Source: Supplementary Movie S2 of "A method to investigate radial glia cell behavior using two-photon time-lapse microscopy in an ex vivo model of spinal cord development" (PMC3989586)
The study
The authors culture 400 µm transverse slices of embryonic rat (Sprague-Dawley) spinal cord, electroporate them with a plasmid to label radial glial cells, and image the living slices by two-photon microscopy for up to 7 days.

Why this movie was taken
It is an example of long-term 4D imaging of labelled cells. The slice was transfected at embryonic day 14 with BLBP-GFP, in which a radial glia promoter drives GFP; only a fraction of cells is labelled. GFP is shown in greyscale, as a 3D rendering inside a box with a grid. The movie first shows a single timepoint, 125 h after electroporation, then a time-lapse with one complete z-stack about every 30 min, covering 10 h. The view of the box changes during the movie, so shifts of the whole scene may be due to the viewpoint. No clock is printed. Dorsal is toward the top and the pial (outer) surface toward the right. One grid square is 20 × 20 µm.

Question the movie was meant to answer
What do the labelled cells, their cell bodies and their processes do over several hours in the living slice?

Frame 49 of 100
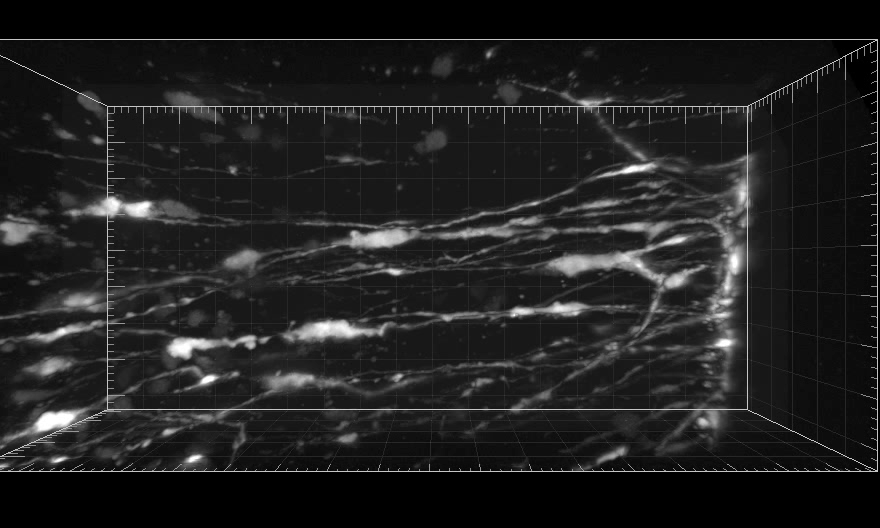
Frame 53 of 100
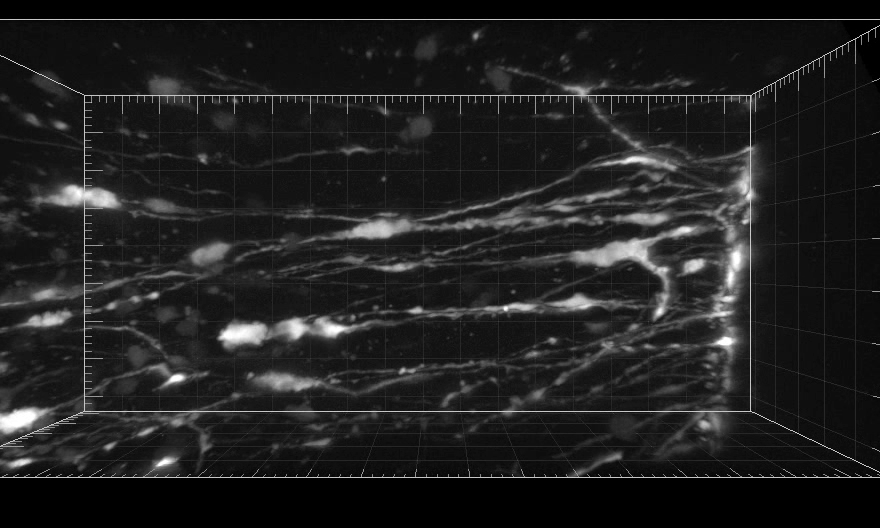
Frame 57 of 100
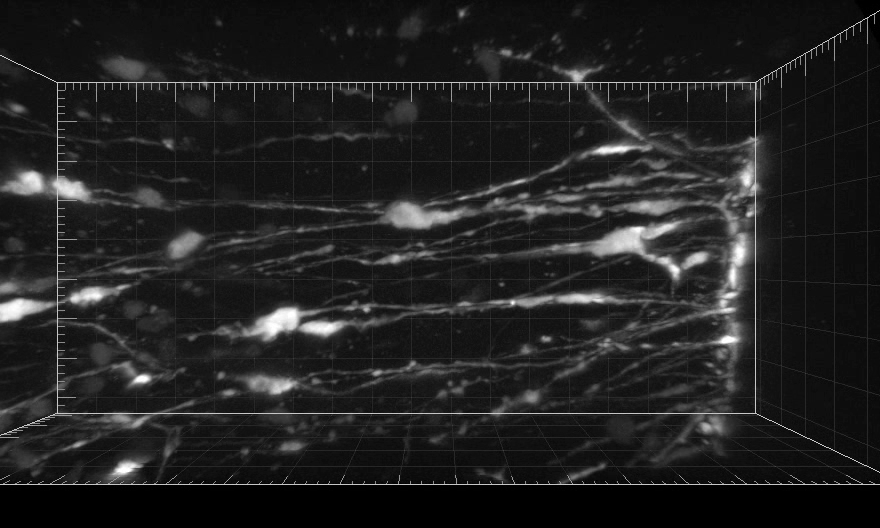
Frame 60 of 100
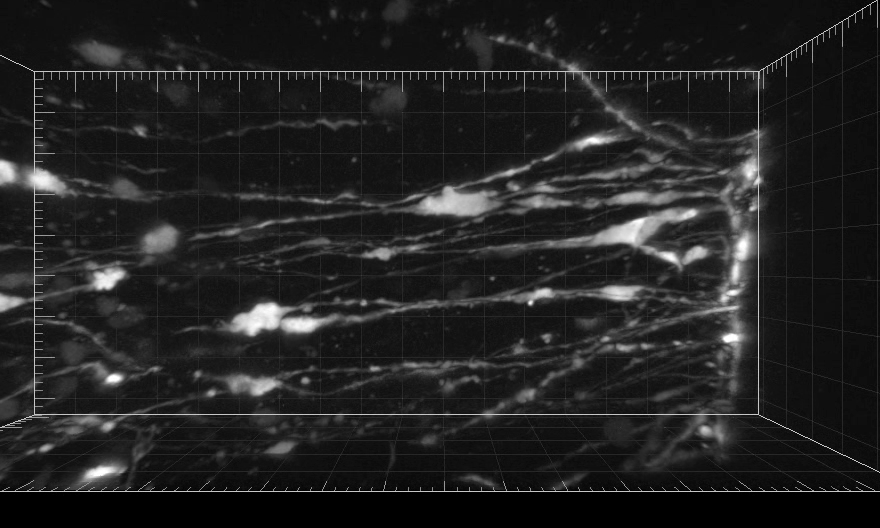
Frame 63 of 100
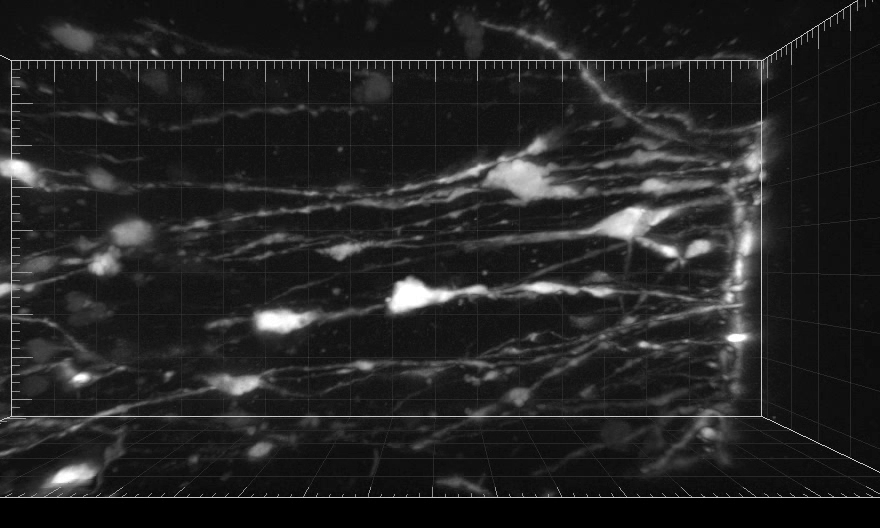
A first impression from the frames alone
Leading processes swell before fast pialward jumps in BLBP-GFP-labelled cells. Seen: a thick or beaded process forms ahead of a soma, then the soma occupies it in one or two steps and the ragged rear smooths (49-53, 57-60, 63-66, 69-71). Jumps alternate with pauses and are not synchronous. Established: swelling followed by nuclear entry is described in migrating neurons. Inference: either a fraction of cells still carrying radial-glia-driven GFP are young neurons, or glial-lineage cells in spinal cord use the same cycle. The sequence is well supported. The mechanism and the cell type are not.

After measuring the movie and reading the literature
Thickened process ahead of stepping spinal cord cells
In one cultured embryonic rat spinal cord slice, labelled cell bodies move toward the outer surface in uneven steps; the process ahead was thick before 6 of 10 large steps but also before 6 of 19 pauses, and images every 30 minutes without a nuclear label cannot show whether a swelling comes first.

The tests that would decide this claim, a nuclear label, images every few minutes, and typing of the same cells, cannot be made on this movie, and my broadest count did not support it.

What is seen: in this one slice, labelled cell bodies travel toward the pia in uneven steps. Each volume is shown for two frames, giving 18 volumes about 30 min apart. Fixed to the back wall of the box, a pial landmark stays within about 1 um along the direction of travel, while central-track bodies move 10-40 um in an interval and then sit still. The upper soma moves almost continuously.

Some episodes look like swelling before entry: the follower at V3-V7, the front body at V11-V13, the rear body at V13-V15, the innermost soma at V7-V9. On four hand-seeded cells, the process ahead was thick before 6 of 9 large steps and 4 of 17 small ones. That analysis left out two bodies that lay side by side. With them included the counts are 6 of 10 and 6 of 19 (p 0.14), and the correlation with the next step falls from 0.50 (p 0.012) to 0.30 (p 0.14). The effect also weakens with a shorter window or without normalising.

Exceptions are plain. The largest jump, about 40 um between frames 61 and 63, lands where the process was thin (245 units before, 1562 after). The lead cell tapers at V2-V4 and then does not advance for about three hours. A thickening near the pia persists about five hours before a body reaches it. The beads at frames 57-60 are partly two bodies on separate processes, and the follower may have overtaken.

Neuronal swellings can last about 11 min (PMC7642122), so at 30 min a swelling, an elongating soma and a soma in transit look alike; a fast cycle is neither shown nor excluded. The nearest paper opened, a review of cortical neurons, describes the same order of events and says it is unknown in non-neuronal migrating cells (PMC5532600). A glial version would be new, but these cells are untyped; the source's E12 slices yield neuronal, astroglial and Olig2+ cells.

The source reports somal translocation and codes speed, without steps or swellings in any of its four figures. Its other movie is a single time point.

My reading (inference): ordinary stepwise somal translocation with a deforming soma.

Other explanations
(1) Neuron-type dilation/nuclear entry cycle in young neurons still holding GFP. For: shapes fit PMC5532600; some BLBP-GFP cells are NeuN+ (Fig. 4B-C; the E12 series). Against: no marker on these cells, pial processes kept, late age, counts above. About 0.2.
(2) The same cycle in glial-lineage cells. For: radial glia promoter; GFP fibres co-label for BLBP (Fig. 1B); authors relate the migration to radial glia becoming astrocytes. Against: no marker or nucleus on these cells; counts above. About 0.1.
(3) Two bodies misread as one cell with a swelling. They meet at V6-V7, lie on two processes (y about -35 and -30 um) at V7-V10, then one jumps, landing at y about -38, which fits the upper one; the former follower may have overtaken. Contributes to frames 57-60 with about 0.5; whole story about 0.1. Follower/lead identity after frame 61 is unresolved.
(4) Beading from unhealthy cells. For: blebbing is the authors' sign of ill health; spots of debris. Against: bodies keep moving and smooth out; slice-level PI labelling is low at 6 DIV (Fig. 1D). About 0.1.
(5) Viewpoint or drift: rejected for steps of 10-40 um.

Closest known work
Nearest: PMC5532600 (opened), review of dilation/swelling in migrating cortical neurons. Same: thick proximal process, elongation, forward movement. Differs: cortex, neurons; it says the structure has never been seen in migrating non-neuronal cells. Left as new: only that similar shapes appear in BLBP-GFP cells of late embryonic rat spinal cord, as description.
PMC7642122 (opened): cortical interneurons, swelling about 11 min, sampled at 2-10 min.
PMC2440755 (opened): fibre-guided cortical neurons, saltatory steps, dilation before the nucleus.
PMC3989586 (source, opened).
Not opened, abstract openings only: PMC4289176, PMC5331215, PMC11790904, PMC7467727. Ten searches returned no paper on such swelling in spinal cord radial or glial cells; they cover titles and abstracts of open papers only.

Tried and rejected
My first statistics excluded the merged pair, and so the largest unswollen jump; that flattered the claim, and including it gives rho 0.30, p 0.14. Viewpoint motion as the cause: rejected. Rear signal as predictor: none. Landing-site swelling before V10-V11: none. Shorter windows or unnormalised signal weaken the effect. V0 may be more than 30 min before V1 and was dropped. Saturation is under 0.31% of pixels but rises after V10, limiting brightness comparisons. 'The sequence is well supported' is not upheld.

